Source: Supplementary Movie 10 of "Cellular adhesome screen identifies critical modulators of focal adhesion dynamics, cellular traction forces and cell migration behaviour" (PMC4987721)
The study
The authors use siRNA to knock down adhesion- and cytoskeleton-related genes in MCF7 human breast cancer cells, then examine cell-matrix adhesions, migration and the forces cells apply to their substrate.

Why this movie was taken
It is one of a set comparing mock-transfected cells with four knockdowns; here TPM1 (tropomyosin 1) is knocked down. The cells are MCF7 overexpressing the IGF1 receptor, serum-starved and then stimulated with IGF1 (100 ng/ml). They sit on a hexagonal array of elastic PDMS pillars (2 µm diameter, 4 µm centre to centre) stamped with partly Alexa647-labelled fibronectin. Red is presumably mCherry-LifeAct (actin); the bluish dots are presumably the labelled pillar tops; what green shows is not stated. White arrows give the size and direction of force calculated from pillar bending (precision about 2 nN); small arrows also appear away from cells. Single panel, live confocal, one frame every 5 min, clock 0 to 395 min. Scale bar 10 µm; reference arrow 20 nN.

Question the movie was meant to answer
How do cell shape, cell position and the forces on the pillars behave over time in TPM1-knockdown cells given IGF1?

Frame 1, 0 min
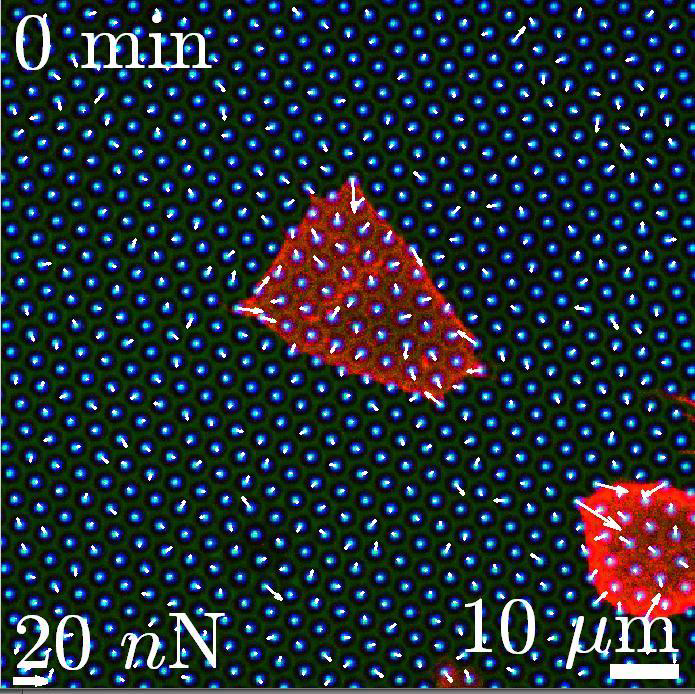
These MCF7 cells hold fibronectin on the pillar tops, most likely through integrins, and link those adhesions to actin. Myosin II normally pulls on that actin, so each bent pillar reports the local inward pull of the cell. In other cells IGF1 activates PI3K and Rac signalling, which drives actin polymerisation, protrusion and adhesion turnover; ordinary MCF7 cells made no lamellipodia in response to IGF1 in one study (PMC3180068), which may be why these overexpress its receptor. Tropomyosin 1 coats actin filaments, stabilises them and helps organise contractile bundles. The experiment therefore asks how cells depleted of it spread, move and pull when stimulated.

At the start, the central cell is already spread over several dozen pillars and anchored mainly at its corners. Its largest forces, about 20 nN at the apex and 14-15 nN at other corners, sit there and point inward, while its straight to slightly concave edges, lined with LifeAct signal, suggest tension carried between corner adhesions. Pillars under its middle carry small, disordered forces, hardly above those on cell-free pillars, so I would not read them as traction. The cell at the lower right is more compact, with a thick actin-rich rim, and pulls one corner pillar inward at about 30 nN. So contractility persists despite the knockdown, though one frame without a control cannot show whether it is reduced. Neither cell shows a clear front yet.

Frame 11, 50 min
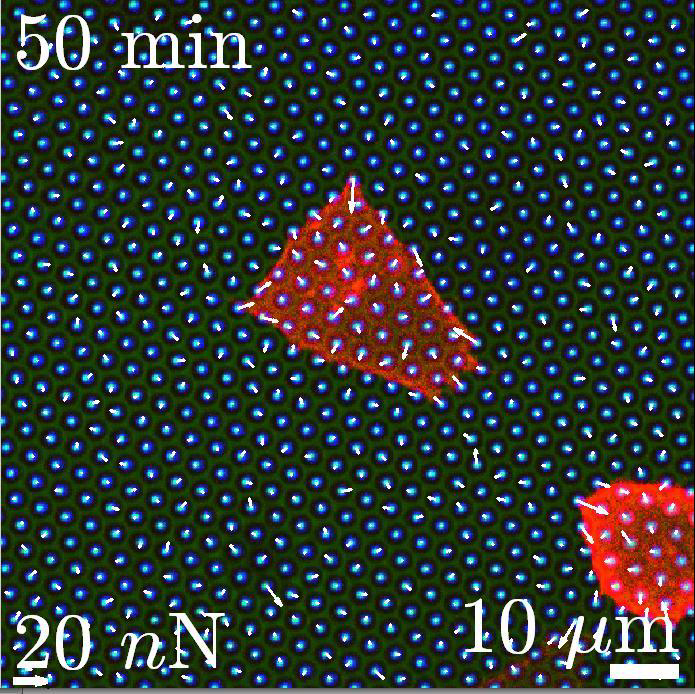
The central cell stays put and keeps its corner-anchored tension, so 50 min of recording brings no clear spreading or migration. Its apex adhesion holds the same pillar at just under 20 nN throughout, which suggests actomyosin pull and anchorage stay balanced there. A small secondary tip beside the apex withdraws by about 25 min, and the edge between apex and left corner smooths, probably because a weak adhesion let go and line tension straightened the margin. At the opposite end, pull persists on one pillar while neighbouring ones relax; the left corner also eases, but only in the latest frame. LifeAct patches gather in the cell's middle without matching inward forces, so they are probably dorsal or loosely coupled actin.

The compact neighbour keeps its actin-rich rim but relaxes: its strongest corner falls from nearly 30 to under 20 nN, and its lower flank draws in. Adhesion turnover or reduced myosin activity could explain this. A faint cell at the lower border repeatedly extends and withdraws thin protrusions. Without the mock control, none of this can be assigned to TPM1 loss.

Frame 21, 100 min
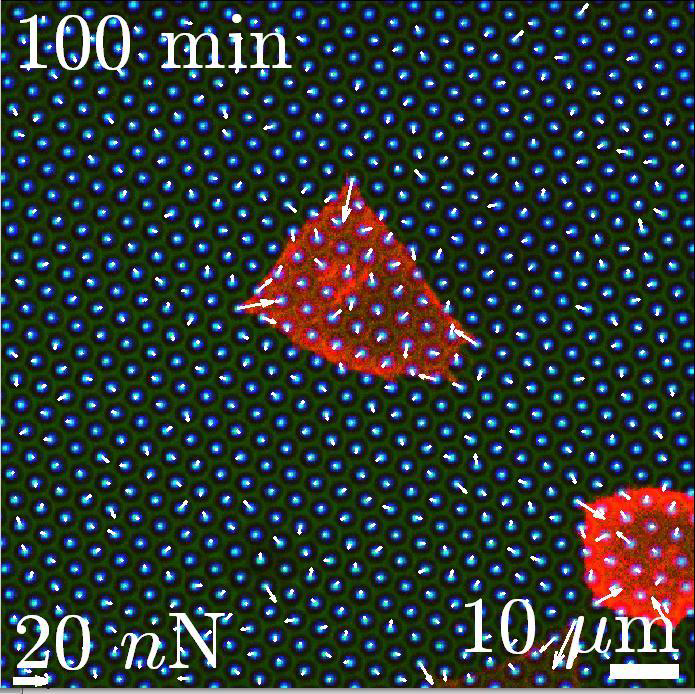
The central cell now pulls harder while holding less ground. Its apex force climbs from about 20 to 25 nN, and the left corner rises from about 9 to 25 nN, so that corner's earlier easing was only transient. Meanwhile the end opposite the apex withdraws, mostly by about 75 min, giving up its outermost tips and curving its lower margin inward, so the cell covers about 7% less area than at 50 min. The strongest pillar there stays near 15-18 nN. Probably weaker adhesions there disassembled and load shifted to the remaining anchors, though higher myosin activity would also raise corner forces. Nothing advances elsewhere to match, so this is local retraction rather than migration. LifeAct streaks in its middle look more aligned, perhaps bundling filaments.

The neighbour reverses its earlier retraction: its lower-left flank pushes out over new pillars, and by 75 min a new corner there pulls inward, reaching about 17 nN. This suggests protrusion followed by loaded adhesion. The faint cell at the border also appears to pull strongly. Substantial contractility therefore persists despite TPM1 knockdown.

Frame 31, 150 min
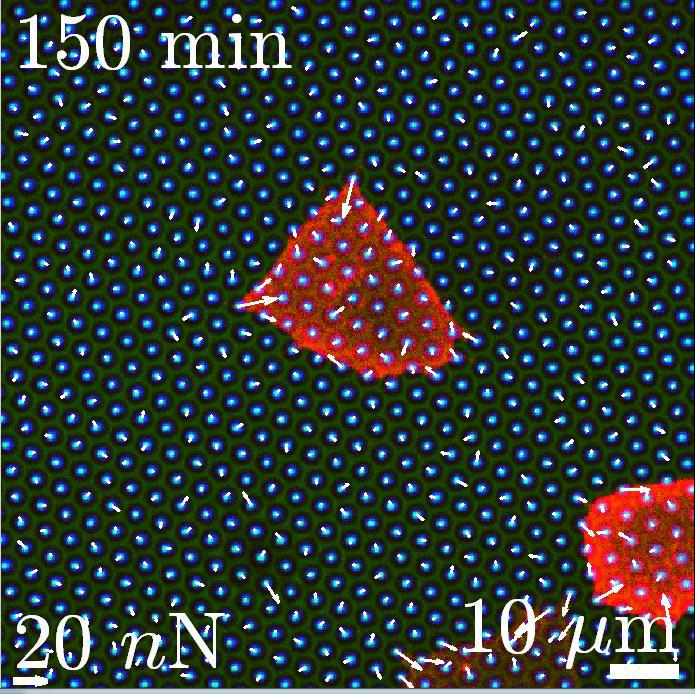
The central cell keeps giving a little ground at the end opposite its apex, and that end now also loses grip. Its last lower tip withdraws after about 125 min, leaving a rounded margin, while the remaining corner pillar eases from about 18 to 9 nN. Adhesions there have probably weakened or disassembled. The apex and left corner hold near 23-27 nN without a matching rise, which argues against simple transfer of load onto them. No opposite edge advances and the total area hardly changes, so this is still retraction in place. The central LifeAct streaks disperse, so my suggestion of bundling filaments now looks doubtful.

The neighbour remodels faster. Its upper-left corner, pulling at about 18 nN, releases between 125 and 135 min; the flank juts out briefly around 140 min, then withdraws. By 150 min a pillar along its upper margin is pulled at about 16 nN, suggesting anchorage moved, while the lower-left corner persists. The faint cell spreads into view, pulling inward at its new edge, consistent with newly loaded adhesions. A bright lobe of another cell reaches in from the right at 135 min and is gone by the next frame, so it probed without anchoring.

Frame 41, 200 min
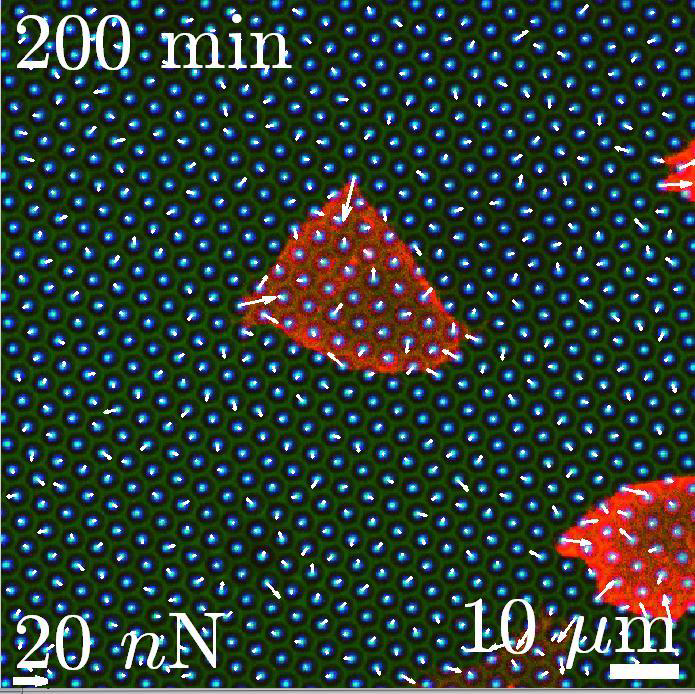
The central cell stops retreating and settles into a stable, three-cornered state. Its rounded lower margin holds, the apex and left corner pull at about 24-28 nN, and the weakened end stays near 8-10 nN. Its remaining adhesions therefore seem to balance the actomyosin pull. A small lobe appears beneath the left corner at 200 min without strong traction.

The neighbour shows protrusion becoming anchorage. Between 160 and 165 min its left flank pushes out a pointed extension; the pillar there is pulled at about 15 nN by 170 min and 27 nN by 180 min, then eases to about 17 nN at 200 min as the tip spreads past it. Probably actin polymerisation extended the edge and new integrin adhesions then coupled to contractile actin within 15-20 min. Its upper-margin and lower-left anchors persist, so this is spreading on one side.

The cell at the right probes in again by 160 min, withdraws by 175 min, then returns by 180 min and pulls at about 20 nN. The faint cell has drawn back by 185 min and its edge pillars relax, so its grip did not last.

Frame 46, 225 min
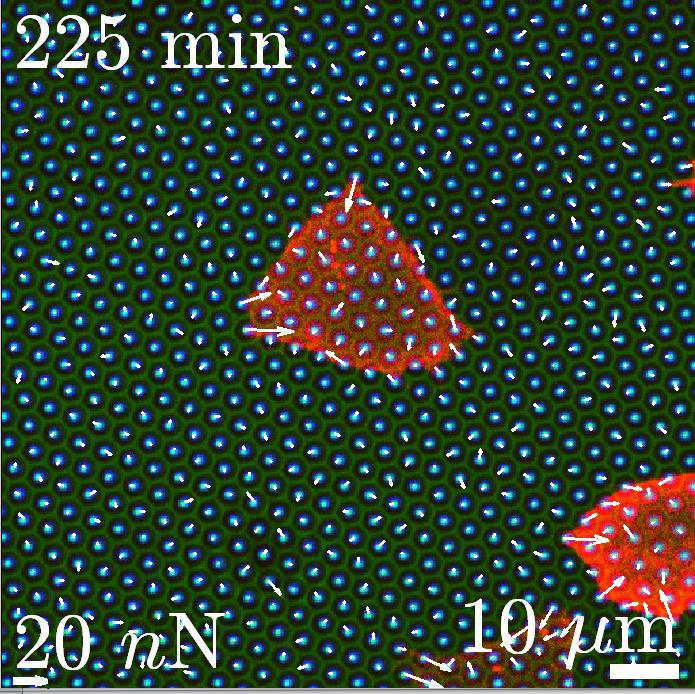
The central cell converts the small lobe beneath its left corner into its strongest anchor. A pillar there bends clearly inward by 210 min and reaches about 27 nN by 225 min. Meanwhile the upper pillar of that corner eases from about 26 to 19 nN, while the apex falls only slightly, from about 25 to 22 nN. Probably a young integrin adhesion matured and coupled to contractile actin, taking a share of the load mainly from its immediate neighbour. The far end stays weak and the cell does not move, so it re-anchors in place.

The neighbour's left extension recovers from its dip, from about 17 to 25 nN, while its outline tapers around that point, consistent with reinforcement under tension.

The cell at the right does the opposite. Its lobe shrinks to a thin strand by 225 min as pull falls from about 20 to 5 nN, suggesting release, with the strand perhaps a retraction fibre. The faint cell extends again around 210 min and then pulls at about 20 nN, so its loss of grip was temporary.

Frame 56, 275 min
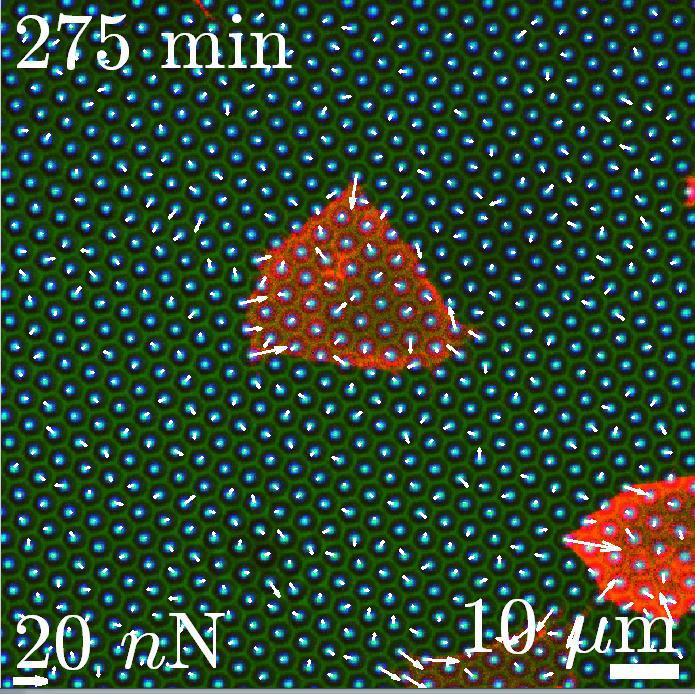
The central cell shifts its left-corner anchorage one pillar further out, probably by protruding, forming a fresh adhesion and then loading it. The left margin spreads down onto the next pillar, which bends inward by 240-245 min and carries about 22 nN by 275 min. The anchor that reached 27 nN falls to about 9 nN, with most of its decline by 250 min, and the older pillar above eases to about 15 nN. Declining load nearer the cell body as the new pillar picks up suggests handover, though adhesion weakening would look similar. From about 265 min the flank above the corner also bulges outward over a new pillar, which then tilts weakly inward. The apex stays near 20-23 nN, and the weak end only sends out a thin protrusion around 250 min and withdraws it, so the cell reshapes locally without migrating.

The neighbour reinforces its left tip to about 32 nN; a brief extension there at 235 min is gone by 240 min. The right-hand cell's strand has almost disappeared by 250 min, consistent with a retraction fibre. The faint cell keeps pulling along its left edge.

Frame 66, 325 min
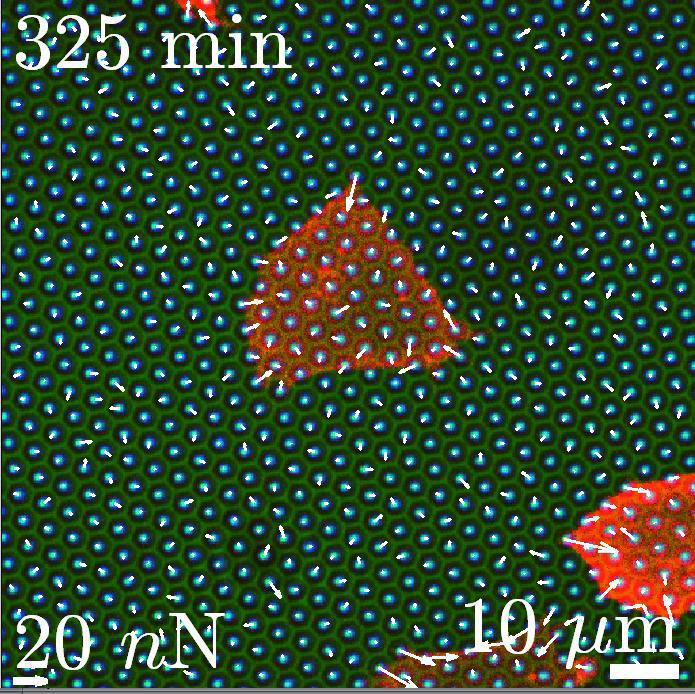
The central cell keeps extending its left corner, but this time grip weakens before a new anchor is loaded. The corner pillar that carried about 22 nN is down to about half by 300 min. Only around 310-315 min does an uneven lobe spread over the next pillars, which then bend inward at roughly 10 nN, while the old pillar relaxes almost completely by 325 min. In the previous step one pillar gave up load as the next took it up; here the drop comes first, which favours local adhesion weakening or reduced contractility. The lower margin flattens, then arches slightly between the corners, consistent with line tension. The apex still pulls near 20 nN, so the cell remodels without clear migration.

The neighbour holds its left tip at about 30 nN or more, indicating a durable adhesion. The faint cell extends an actin-rich lobe at 290 min, withdraws it by 300, then spreads again while pulling at 20-25 nN. A cell at the upper border, which has sent in only thin processes, protrudes a lobe from 320 min and pulls nearby pillars toward itself at roughly 10 nN.

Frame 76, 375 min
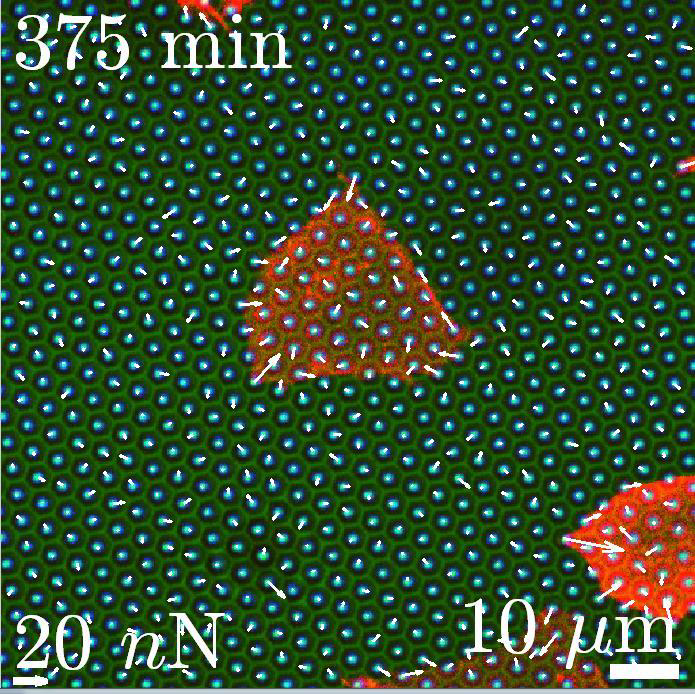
The central cell turns its left-corner lobe into a strong anchor while its long-lived apex loosens. The corner pillar, pulled inward at about 11 nN at 325 min, reaches about 19 nN by 340 min and then holds around 20-22 nN, while the lower margin stays near the same row of pillars. Grip therefore strengthens without much new spreading, probably because young integrin adhesions mature and couple to contractile actin. Apex pull declines gradually from about 20 to 15 nN, mostly after the corner has strengthened, and a neighbouring pillar on the left flank takes up about 15 nN from roughly 355 min. Partial load sharing fits, as does weakening of the apex adhesion; a thin process beyond the apex at 375 min could be either probing or a retraction fibre.

The compact neighbour keeps its left tip at about 32-38 nN. The faint cell draws its upper-left margin back between 355 and 370 min and its pull there falls from about 25 to below 10 nN, although it extends again along the lower border by 375 min. The upper-border cell spreads wider by 375 min, and the right-hand cell pokes a lobe into view at 370 min that is almost gone five minutes later.

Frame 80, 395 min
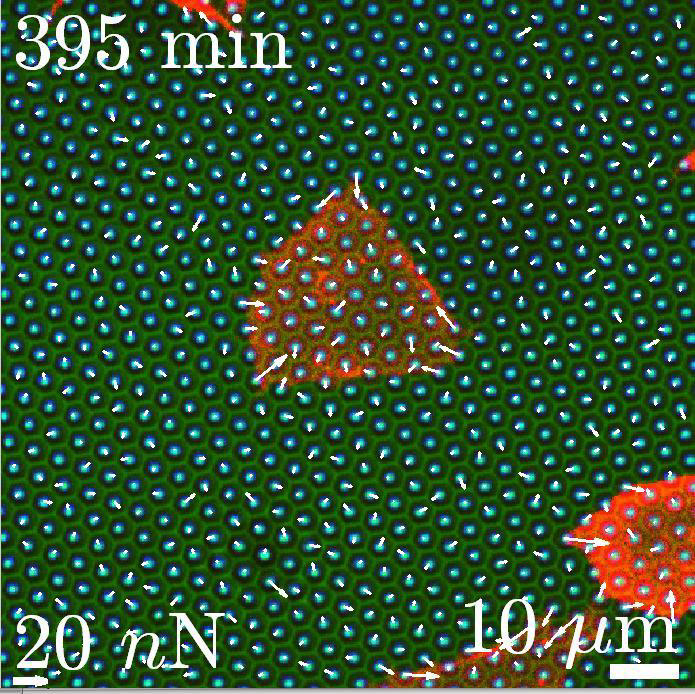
The compact neighbour loosens its most durable anchor as the recording ends. Its left tip holds above 30 nN until 385 min, then drops to about 23 nN by 390 min as a small lobe spreads past that pillar. The lobe is gone by 395 min, but the pull stays near 25 nN, so the tip still holds at lower load. Probably brief actin-driven protrusion accompanied adhesion remodelling or reduced coupling to contractile actin; no new outer anchor forms. Another brief bulge on its lower flank at 380 min vanishes within five minutes.

The central cell settles: its left corner stays near 20-23 nN and its apex near 14-15 nN, with the flank pillar beside it pulling about as hard. Its once-weak end now fluctuates between about 10 and 17 nN without a clear trend, while the lower margin straightens, consistent with tension between corners. The thin process beyond the apex disappears. The faint cell retracts its left tip, yet pulls nearby at about 20 nN.

Over 395 min, the central cell repeatedly exchanges anchors without sustained migration. TPM1-depleted cells therefore still contract; whether they contract less cannot be read from these cells alone.

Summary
MCF7 cells grip fibronectin on the pillars, most likely through integrins, and actomyosin presumably pulls these adhesions inward. Forces concentrate at corners, with LifeAct-lined edges between them consistent with line tension. At 0 min the central cell pulls hardest at its apex, about 20 nN. By 100 min its apex and left corner reach about 25 nN while the end opposite the apex retracts, and by 150 min that end's grip has weakened. From 200 min the left corner protrudes, and a pillar there carries about 27 nN by 225 min. Anchorage then steps outward: grip falls around 300 min, new pillars load from 315 min, and the corner holds about 20-23 nN to the end as the apex eases to about 14 nN. The cell shrinks by about 15% by 175-200 min and nearly regains its area by 375 min. The compact neighbour extends leftward at 160-165 min, loads that tip to 30-38 nN, and drops to about 23 nN at 390 min. The faint cell repeatedly spreads, pulls and retracts. The right-hand and upper cells send in brief or partial protrusions.

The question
The movie answers the descriptive question clearly for the central cell and partly for the others, which are cut by the field edge. The central cell changes from an elongated quadrilateral (0 min) to a rough triangle (225 min), then broadens on its left side (325, 395 min). Its centre moves only about 2.5 µm and its apex stays on the same pillar, so it remodels without sustained migration. Its peak force stays between about 17 and 29 nN, but the sites change. Most cell-free pillars read about 3 nN; a few carry a near-constant 7-10 nN, probably a fixed pillar offset, so changes of 10 nN at an anchor are meaningful.

The companion mock movie shows one cell behaving differently: it throws out and withdraws long protrusions, overlaps its own outline an hour earlier by only 42-80% (88-94% here), then spreads to more than twice its initial area, with peak pulls commonly near 33 nN against about 22 nN in this central cell. The compact TPM1-depleted neighbour pulls as hard as the mock cell, so a lower force is not established. In the companion migration fields, too, mock cells elongate and rearrange while TPM1-depleted cells stay mostly in flat islands. This points to reduced shape change and movement after TPM1 knockdown, but from single fields and few cells. Without a pre-IGF1 period, the effect of IGF1 cannot be judged.

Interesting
The left corner moves its anchor pillar by pillar. New sites begin to pull within about 5-10 min of protrusion and approach full load about 25-40 min after it, with one gap in grip around 300 min. This could reflect adhesion maturation and turnover. I am fairly sure of the sequence, less of the cause. In another cell type, losing Tpm1 impaired adhesion maturation and lowered traction, yet sped up migration (U2OS cells, PMC10957975), so the quiet behaviour here may depend on cell type. Paxillin and a vinculin tension sensor, imaged with pillar forces in mock and depleted cells, would test it.

The apex keeps one pillar for 395 min although its pull varies between about 26 and 14 nN. An adhesion's persistence may therefore be partly independent of its load; other work found adhesion growth unchanged when cell tension fell by 75%, though lifetime shortened at low tension (PMC3726642). I am confident of the position, but not that a single adhesion persisted. Paxillin imaging with FRAP, and acute myosin inhibition, would test this.

The faint cell pulls at 20-25 nN despite weak LifeAct signal, so reporter brightness does not simply predict traction. Variable reporter expression is a likely reason; uneven TPM1 knockdown could also add differences between cells. Phalloidin and TPM1 staining of the same cells after force recording would separate these.

